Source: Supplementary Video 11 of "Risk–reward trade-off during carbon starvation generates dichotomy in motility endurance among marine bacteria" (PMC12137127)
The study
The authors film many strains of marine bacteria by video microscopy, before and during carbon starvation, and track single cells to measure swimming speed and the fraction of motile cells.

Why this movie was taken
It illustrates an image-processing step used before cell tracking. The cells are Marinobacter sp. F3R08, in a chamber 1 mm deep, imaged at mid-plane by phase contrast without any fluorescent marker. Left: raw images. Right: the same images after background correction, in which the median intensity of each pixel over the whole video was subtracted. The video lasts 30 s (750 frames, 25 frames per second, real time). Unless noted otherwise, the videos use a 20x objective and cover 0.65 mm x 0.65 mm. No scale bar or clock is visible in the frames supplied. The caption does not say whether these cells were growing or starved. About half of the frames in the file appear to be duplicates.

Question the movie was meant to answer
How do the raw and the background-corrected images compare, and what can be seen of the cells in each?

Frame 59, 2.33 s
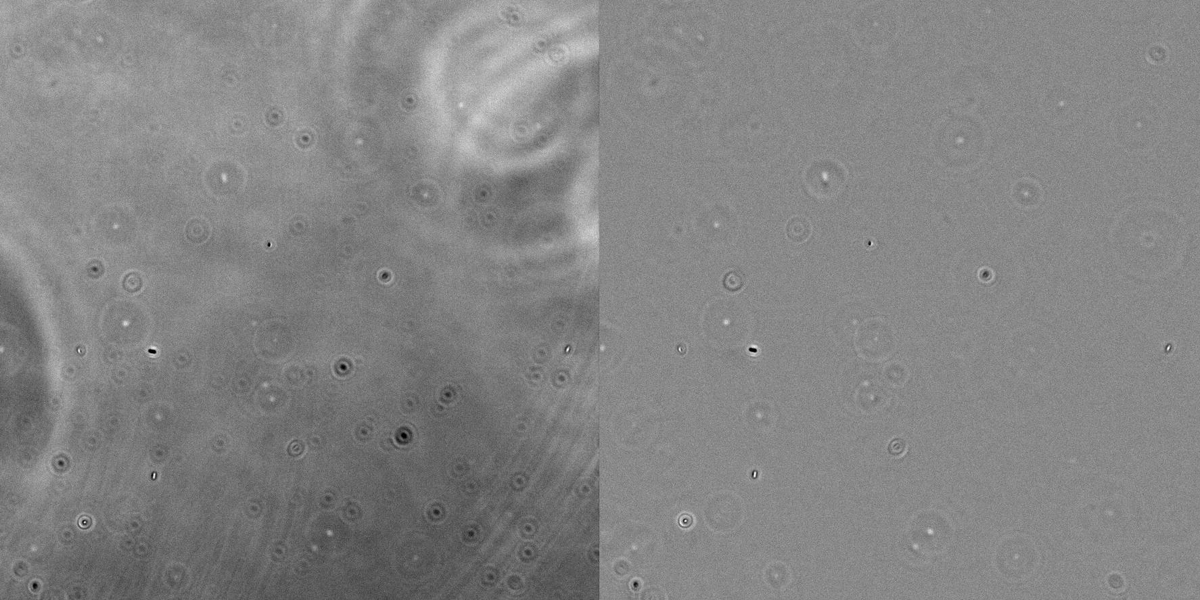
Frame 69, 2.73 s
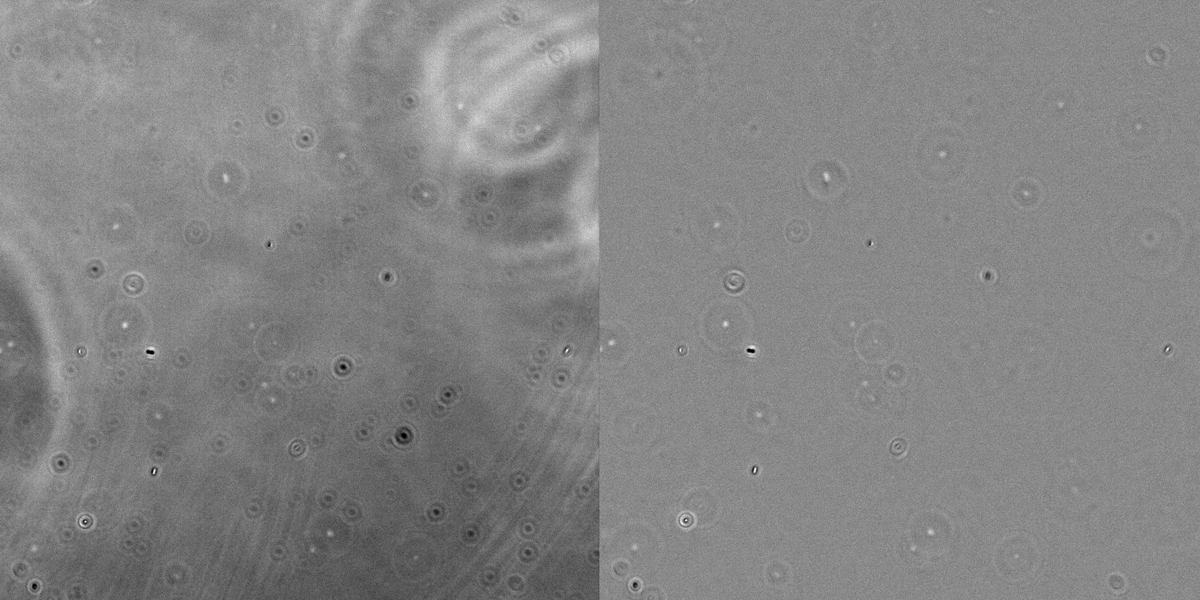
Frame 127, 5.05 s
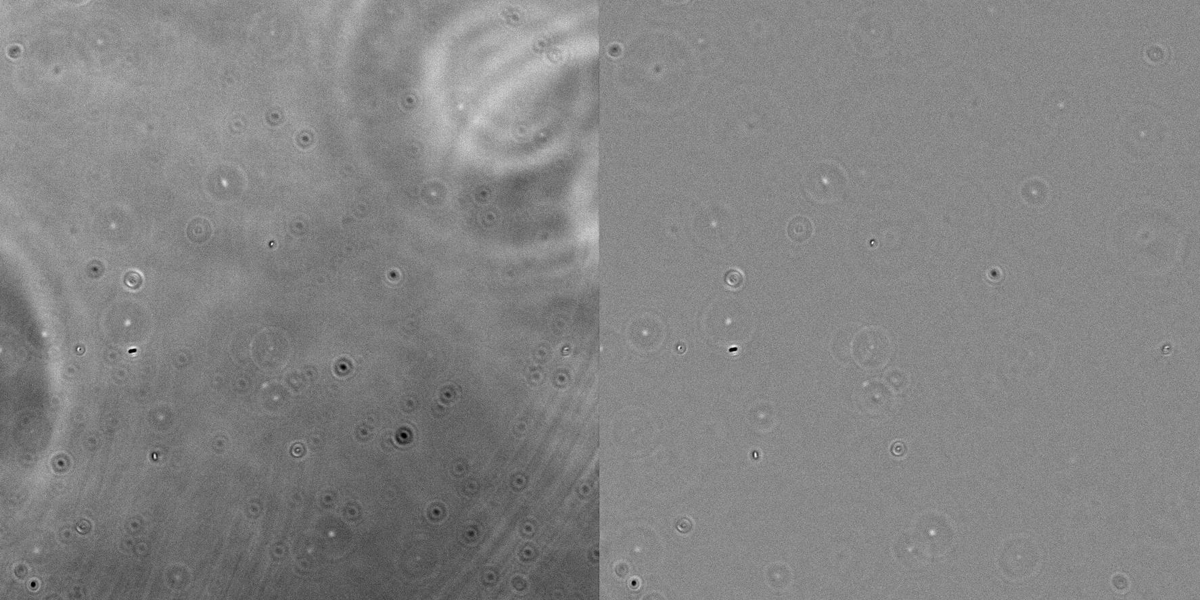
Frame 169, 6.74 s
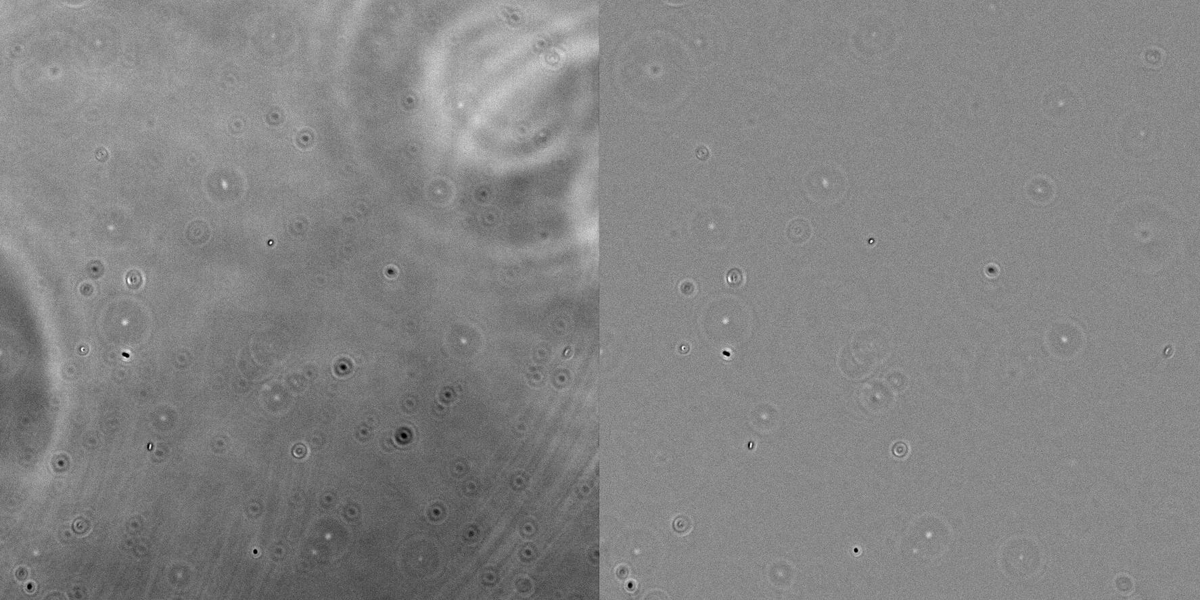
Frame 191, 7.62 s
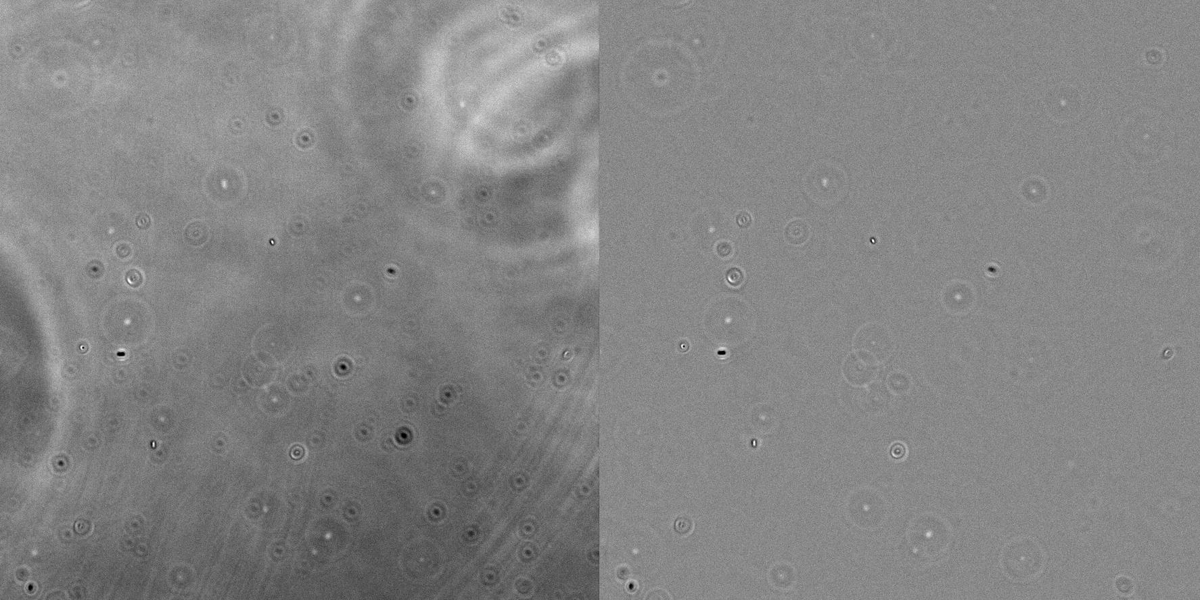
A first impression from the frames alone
One cell stops, restarts, reverses, stops again and restarts. Seen: it stalls at about 3.5-5.2 s, runs, backs up along nearly the same line just after 8 s, stands still at about 8.8-10.8 s, and leaves at its earlier speed. Ring size is steady during both standstills, so they look like true pauses. Established: polar flagellar motors can reverse. Inference: long pauses mean the motor stops, slips or loses energy and recovers, unlike its steady neighbours. A snapshot or short track would call this motile cell non-motile, which matters for motile-fraction measurements.

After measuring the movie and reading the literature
One swimming bacterium halts and restarts twice
One marine bacterium in this film, swimming in open liquid, slowed to a near-halt for almost two seconds, swam on, backed up, stopped again for over a second and a half, and then left at its earlier speed; the cause of the stops cannot be seen.

The tests that would name the cause could not be run: no flagellum is visible, unique frames are 80 ms apart, and no membrane potential was measured. One measurement also went against the first reader's wording. Over the whole first halt the cell moved more than all six non-motile neighbours, so that halt is about 0.8 s of standstill followed by slow motion, not a full stop.

What is seen concerns one cell, two halts and one reversal. It enters at 69 um/s, halts at about 3.4-5.1 s, runs at up to 79 um/s, backs up near 8.1 s within 15 degrees of its own line, halts at 8.8-10.5 s, recovers through a slow phase, and leaves at its former speed (55 against 57 um/s). The ring stays within half a pixel during each halt and changes by many pixels during runs, so the cell was not swimming along the optical axis. The second halt is the stronger: up to 0.48 s the cell wanders as non-motile neighbours do, with no persistent direction, although its net shift of 3.4 um slightly exceeds all six. A second cell passing about 20 um away before the reversal stays separate.

No other directed track paused for half a second: 2 of 35 pieces, both from this cell. Most pieces are short, so this is not a rate. In Video 6, 0 of 7 candidates were acceptable in crowded fields, which settles nothing.

Temporary loss of thrust is the best reading. Fast unresolved reversals and sticking to unseen debris remain. That the motor stopped, slipped or lost energy is untested. The remark on measurement is half right: 38 of 159 windows of 0.64 s fall below the authors' 12 um/s limit, but the whole track averages 38 um/s and would count as motile; only a broken track would mislead.

The source paper infers pausing from flagellated but non-motile cells (Fig. 2, which does not include this strain), says pause length cannot be determined from its data, and told reviewers that switching would take much longer than 30 s. This cell is one exception on a scale of about two seconds, if brief pauses count as switching. Fig. 1 shows only populations.

The nearest paper I opened reports run-reverse-pause swimming of P. aeruginosa in liquid, with speed falling to nearly zero. What is left as new is one example in Marinobacter, of unknown nutritional state.

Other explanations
Rapid back-and-forth reversals averaging to zero: about 0.15. Not excluded below 80 ms; against it, the largest 80 ms step in halt 2 is 1.5 um, where a 55 um/s run gives about 4.4 um (arithmetic). For it: F3R08's mean reorientation rate is 2.2-2.9 per s.
Brief sticking to unseen debris or mucus: about 0.1. No particle is seen, but a small free-floating one would be missed; the cell still wanders.
Axial swimming: about 0.02; ring radius stable within 0.5 px in each halt. Pixels were not converted to micrometres of depth.
Identity swap: about 0.02; the cell passing about 20 um away just before the reversal stays separate in every frame shown.
Median-subtraction or tracking artefact: about 0.01; visible by eye and found by a second linker.
Passing cell as cause of the reversal: untested, coincident in time only.

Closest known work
Nearest: PMC4817248 (opened at its pause passages): P. aeruginosa, polar flagellum, about 65 um from walls, run-reverse-pause; speed falls to nearly 0, direction tends to be kept, pauses take 4.3% of tracking time. Same: free liquid, near-zero speed, recovery, reversals. Differs: species. Its pause durations were not read, so I cannot say that these halts are longer.
PMC13188907 (opened in passages): P. aeruginosa pauses in agar, one about 30 s; under 1% of motility events in ordinary bulk liquid; more after agar exposure, linked to c-di-GMP and FlgZ.
PMC8478464 (opened in passages): V. cholerae slowdowns averaging 0.12 s.
PMC9198570 (abstract only): short motor stops in R. sphaeroides.
PMC6486476 (Azospirillum pauses): not openly readable.
Left as new: one example in Marinobacter. Two searches naming Marinobacter returned no report of it.

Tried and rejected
Identity swap, axial motion and background-subtraction artefact were tested and are unlikely. My first statement that the paused cell was no more mobile than its neighbours failed on re-measurement for halt 1 as a whole and was narrowed. The raw list of 74 'motile' tracks held jittering or re-linked objects and was replaced by 35 directed pieces; pieces are not cells. Video 6 candidates were not accepted. The first Video 6 run failed for memory.

